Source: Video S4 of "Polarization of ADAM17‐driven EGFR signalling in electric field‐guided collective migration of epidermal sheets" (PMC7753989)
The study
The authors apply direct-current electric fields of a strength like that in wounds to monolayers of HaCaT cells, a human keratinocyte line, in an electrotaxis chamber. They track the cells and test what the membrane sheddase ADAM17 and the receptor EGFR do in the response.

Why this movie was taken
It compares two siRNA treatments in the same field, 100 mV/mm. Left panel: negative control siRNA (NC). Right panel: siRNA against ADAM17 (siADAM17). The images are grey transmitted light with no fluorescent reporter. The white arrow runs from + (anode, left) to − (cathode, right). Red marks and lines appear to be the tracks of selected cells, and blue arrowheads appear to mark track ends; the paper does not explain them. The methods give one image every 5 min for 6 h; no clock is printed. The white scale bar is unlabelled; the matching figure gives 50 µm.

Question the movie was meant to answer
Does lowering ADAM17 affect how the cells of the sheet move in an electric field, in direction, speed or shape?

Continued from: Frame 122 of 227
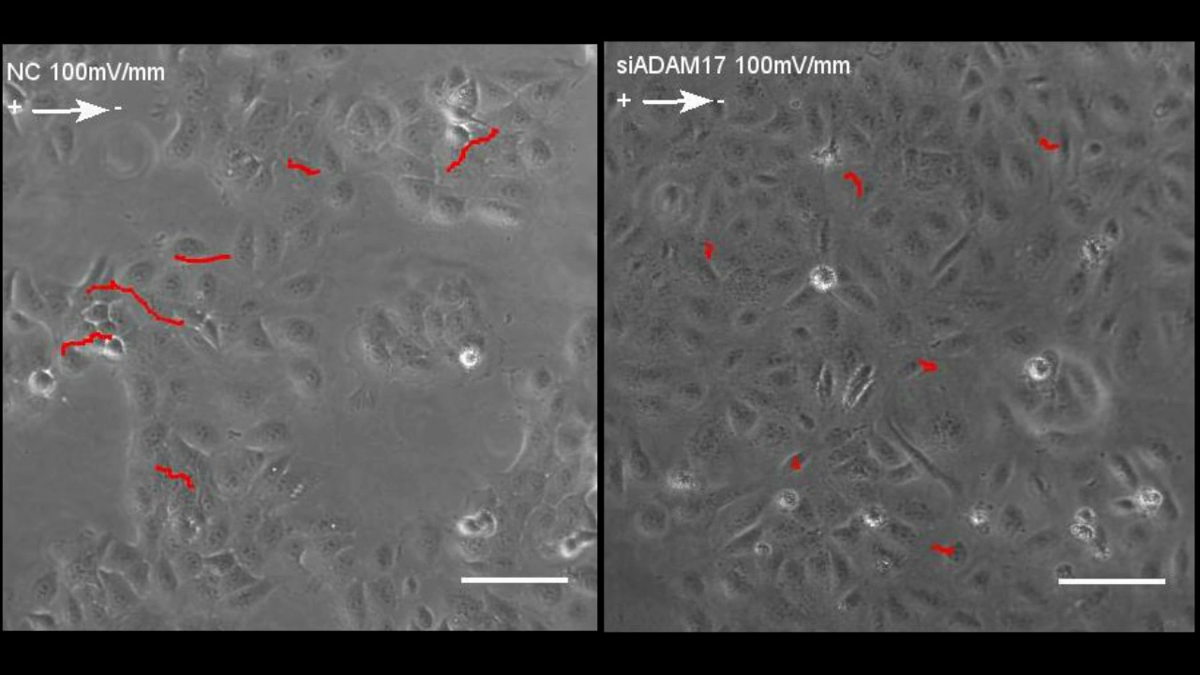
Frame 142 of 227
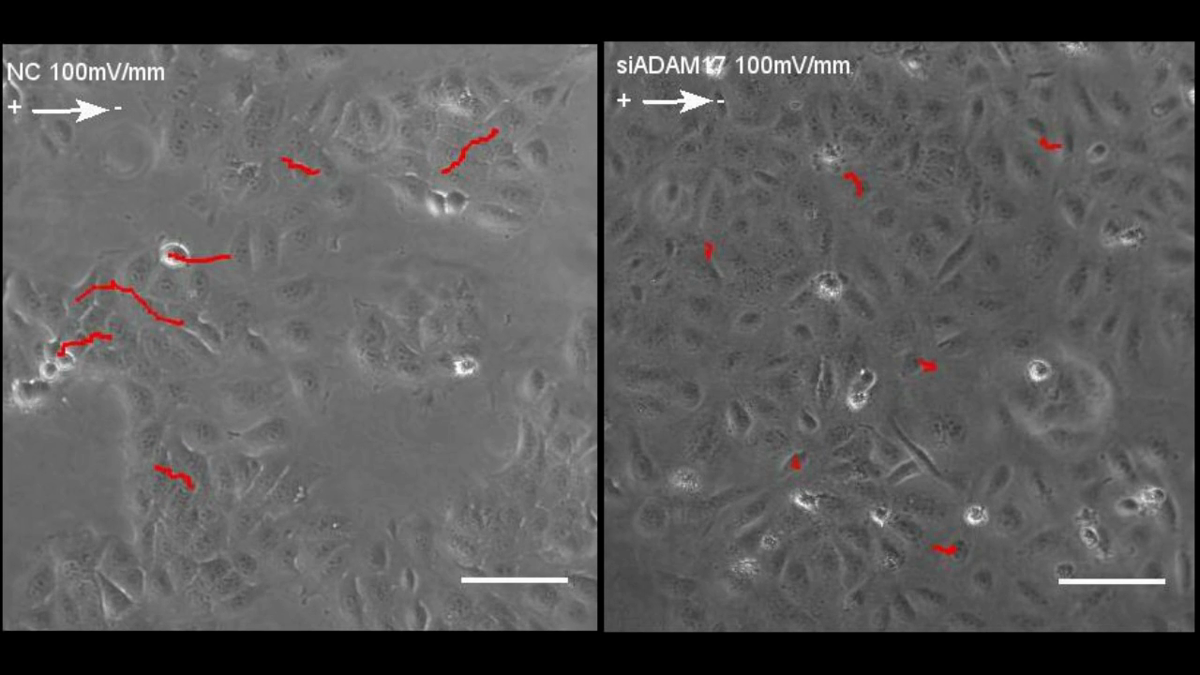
Rounding now halts two marked control cells, and one of them divides, so the advance of single cells becomes patchy while the strands still drift anodally at about 1.6 µm/h. The cells in the upper strand and at the anodal margin contract within a few frames into bright, round bodies, and their tracks stop lengthening as adhesion and traction presumably fall. The marginal cell then cleaves, about 30 min after it began to round, leaving two small daughters at its track end; the upper one has not cleaved. A nearby unmarked cell rounds up and splits in about 30 min too. The longest track advances anodally again as the daughters beside it flatten, but it probably no longer follows its first cell. The round cell at the free edge elongates and leaves a small round body beside an irregular, blebbing mass, so cleavage seems likely but its daughters' survival is unclear.

The siADAM17 tracks hardly change. One cell there newly rounds up, while a member of a spindle-shaped pair contracts and blebs, and a long-rounded cell turns ragged. A granular body stays lodged among the cells for most of the interval and then shifts cathodally while they stay still, supporting passive transport. Continued loss of cells still complicates any claim about motility.

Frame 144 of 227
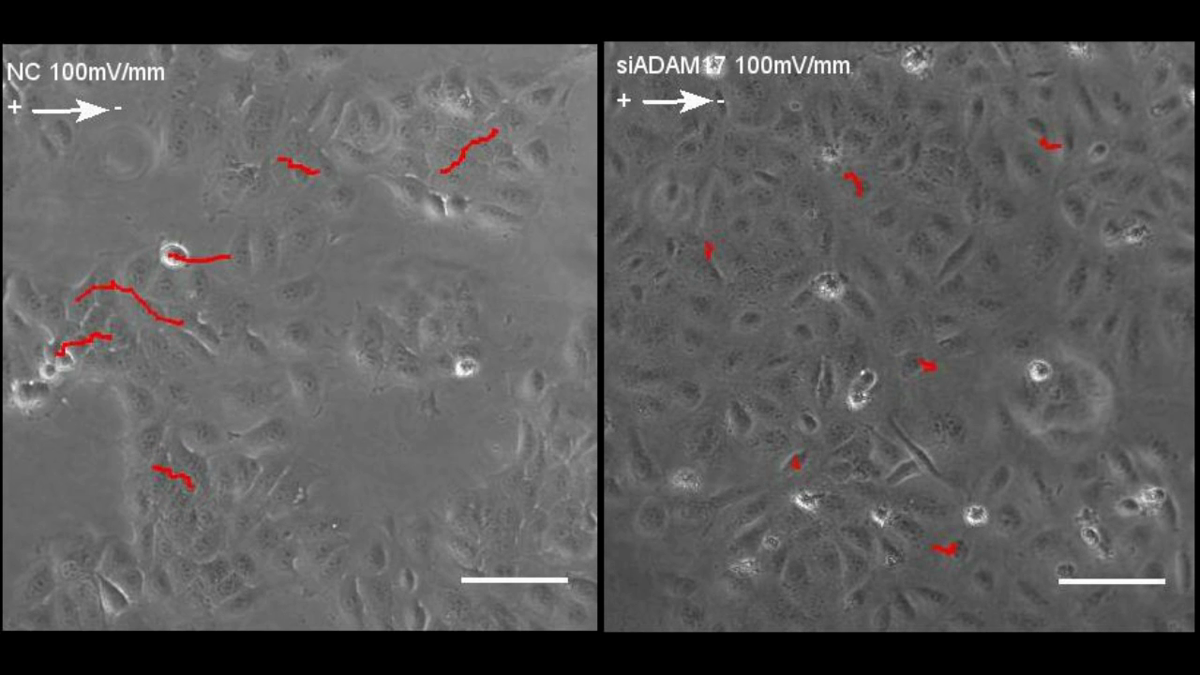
The newest control daughters are re-attaching quickly. The pair at the margin of the upper strand loses much of its bright, raised outline and tapers along the strand, with a sharp boundary still between them. This takes a single 5-min image step and fits renewed adhesion and spreading after cleavage. The marked cell in the upper strand stays round and uncleaved with its track halted, whereas two flat, attached cells each creep slightly further toward the anode. That contrast supports loss of traction as the reason for the pause, but steps this small say nothing about speed. A bright cell in the isolated island becomes smoother and rounder, with its fate still open.

The siADAM17 tracks do not change. Near the upper edge of the sheet, a small bright patch enlarges in place into a blebbed, granular body. A cell contracting and dying there seems more likely than mitosis, because the surface is ragged rather than smooth, or than a body carried in, because it does not travel.

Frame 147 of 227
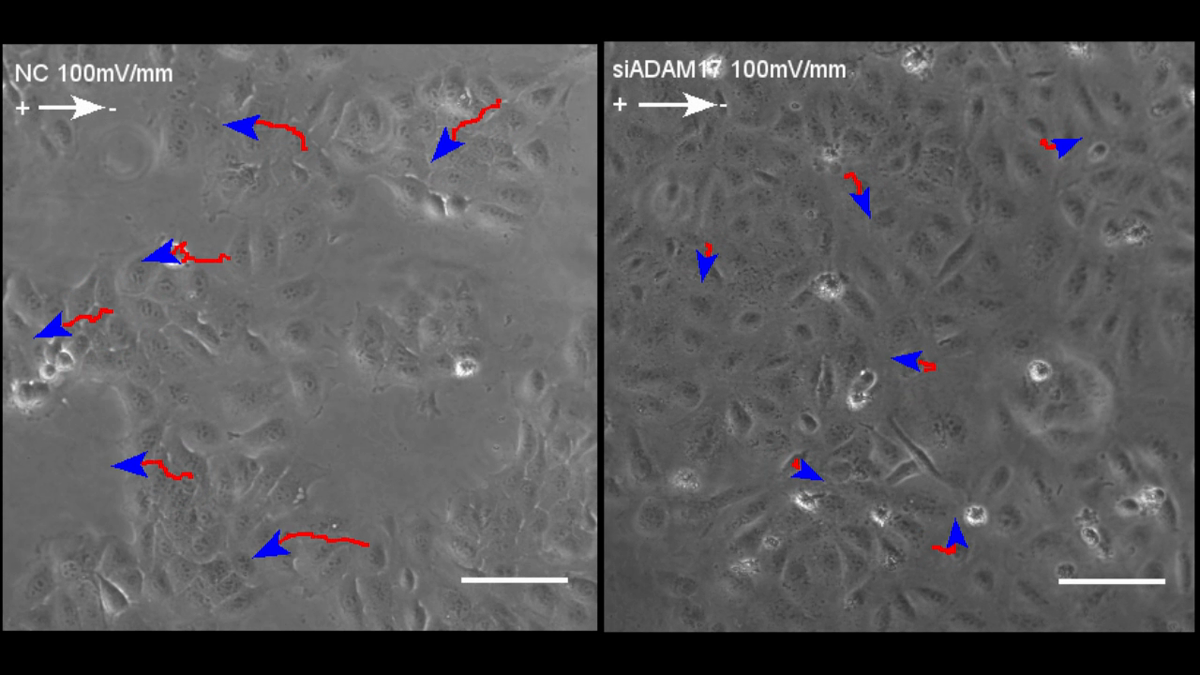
The cells make no visible move here: both populations keep the same outlines and contacts, and the round control cell in the upper strand remains uncleaved. What is added is a summary of their net paths. All six marked control cells point anodally, ending roughly 25-45 µm from their starts if the bar is 50 µm. The siADAM17 cells end only about 5-12 µm away, pointing in mixed directions. This fits less ADAM17 weakening both movement and alignment, perhaps through reduced EGFR ligand release, though crowding and cell loss remain alternatives.

The control set has changed: the longest, doubtful track is absent, a cell in the lower strand has been added, and three other paths start about 13 µm from where those cells were first marked. The anodal bias therefore does not depend on the doubtful track, but the distances shown differ from those built up image by image.

The recording ends at about 6 h, and this view repeats its last image.

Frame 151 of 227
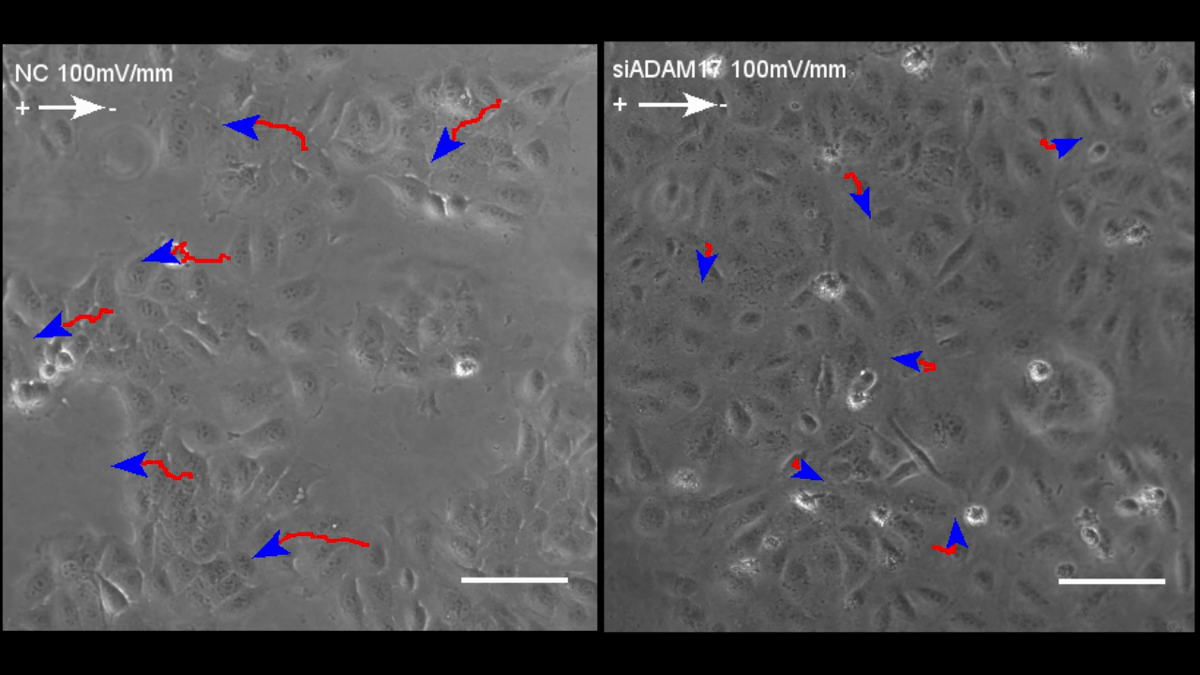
The cells do nothing new here, and this is probably the last image held still rather than a pause in their behaviour. Even the blebbing, granular siADAM17 cells and the lobed round body in their sheet, which should flicker from one image to the next, keep exactly the same outlines, and the round control cell in the upper strand is still uncleaved. The stillness therefore says nothing about adhesion, exhaustion or a lost response to the field, and the fate of those round cells stays open.

The comparison rests on the net paths already described: control cells displaced toward the anode, siADAM17 cells barely displaced and without a common heading. Reduced ADAM17 signalling could explain that difference, but the denser siADAM17 sheet and its dying cells could contribute, and six selected cells per population cannot separate these causes.

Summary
HaCaT keratinocytes must couple a directional cue to adhesion, traction and junctions; from other work, ADAM17 can support this by releasing EGFR ligands. Each 5-min image fills two movie frames, so the 6 h recording ends at frame 144 and the rest is held still.

For the first 35 min neither population drifted. Between frames 14 and 26 (35-65 min) the control cells began to move together toward the anode. The drift averaged over strands and islands was about 3.5-4 µm/h until about 1.5 h, then slowed to about 1.5 µm/h, adding up to roughly 11 µm, while bare substrate stayed put. By frame 142, five marked cells spanned about 18-31 µm net if the bar is 50 µm; a sixth, longer track contains a doubtful jump. siADAM17 tracks spanned only about 3-11 µm, with mixed headings, and their sheet never drifted anodally; if anything it crept a few micrometres cathodally, part of which may be stage drift.

Control cells repeatedly rounded, cleaved and respread, and marked ones paused while doing so. siADAM17 cells also divided, especially early, but later more of them became granular, blebbed or stayed round.

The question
The movie answers partly. Lower ADAM17 went with much shorter net displacement and loss of the shared anodal heading; frames 26, 52 and 142 show the divergence and frame 151 summarises it. Several control paths in frame 151 are redrawn from new starts, so frame 142 is the better basis for distances. Shape is not answered: both populations include polygonal, tapered and rounded cells, with no measured alignment. The siADAM17 sheet began denser (frame 1) and lost cells later, and only six cells per population are marked. Companion movies of the study help: an untreated, fairly dense sheet drifted about 32 µm anodally in the same field but only about 2 µm without it, so crowding alone need not stop the response, and cells given the ADAM17 inhibitor TAPI-2 drifted about 3 µm against 14 µm in their control. No knockdown check or ligand rescue is shown here.

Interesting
1. Control cells moved anodally, whereas keratinocytes in other studies go cathodally [PMC4437307]. HaCaT sheets elsewhere also go anodally [PMC10365154], so this is probably a property of the line. Almost every part of the strands and islands drifted that way, including margins facing the cathode, which argues against simple outgrowth into free space. I am fairly sure of the direction. Reverse polarity at matched density, and compare primary keratinocytes. Detached bodies in the siADAM17 chamber drifted cathodally, possibly by electroosmosis; beads would measure flow.

2. Three marked control cells rounded and cleaved during the recording (frames 78, 84 and 138), and their tracks stalled meanwhile. Mitosis may interrupt traction, so division rate would affect measured speed. Confidence is moderate, from few cells. Combine a chromatin reporter with traction microscopy, and compare cells before, during and after mitosis.

3. Several siADAM17 cells stayed round, then blebbed or turned granular without visible cleavage. Reduced EGFR survival signalling, failed mitosis or transfection stress could explain this. Confidence is low to moderate. Image chromatin with a caspase reporter, use a second siRNA, and add HB-EGF or siRNA-resistant ADAM17.

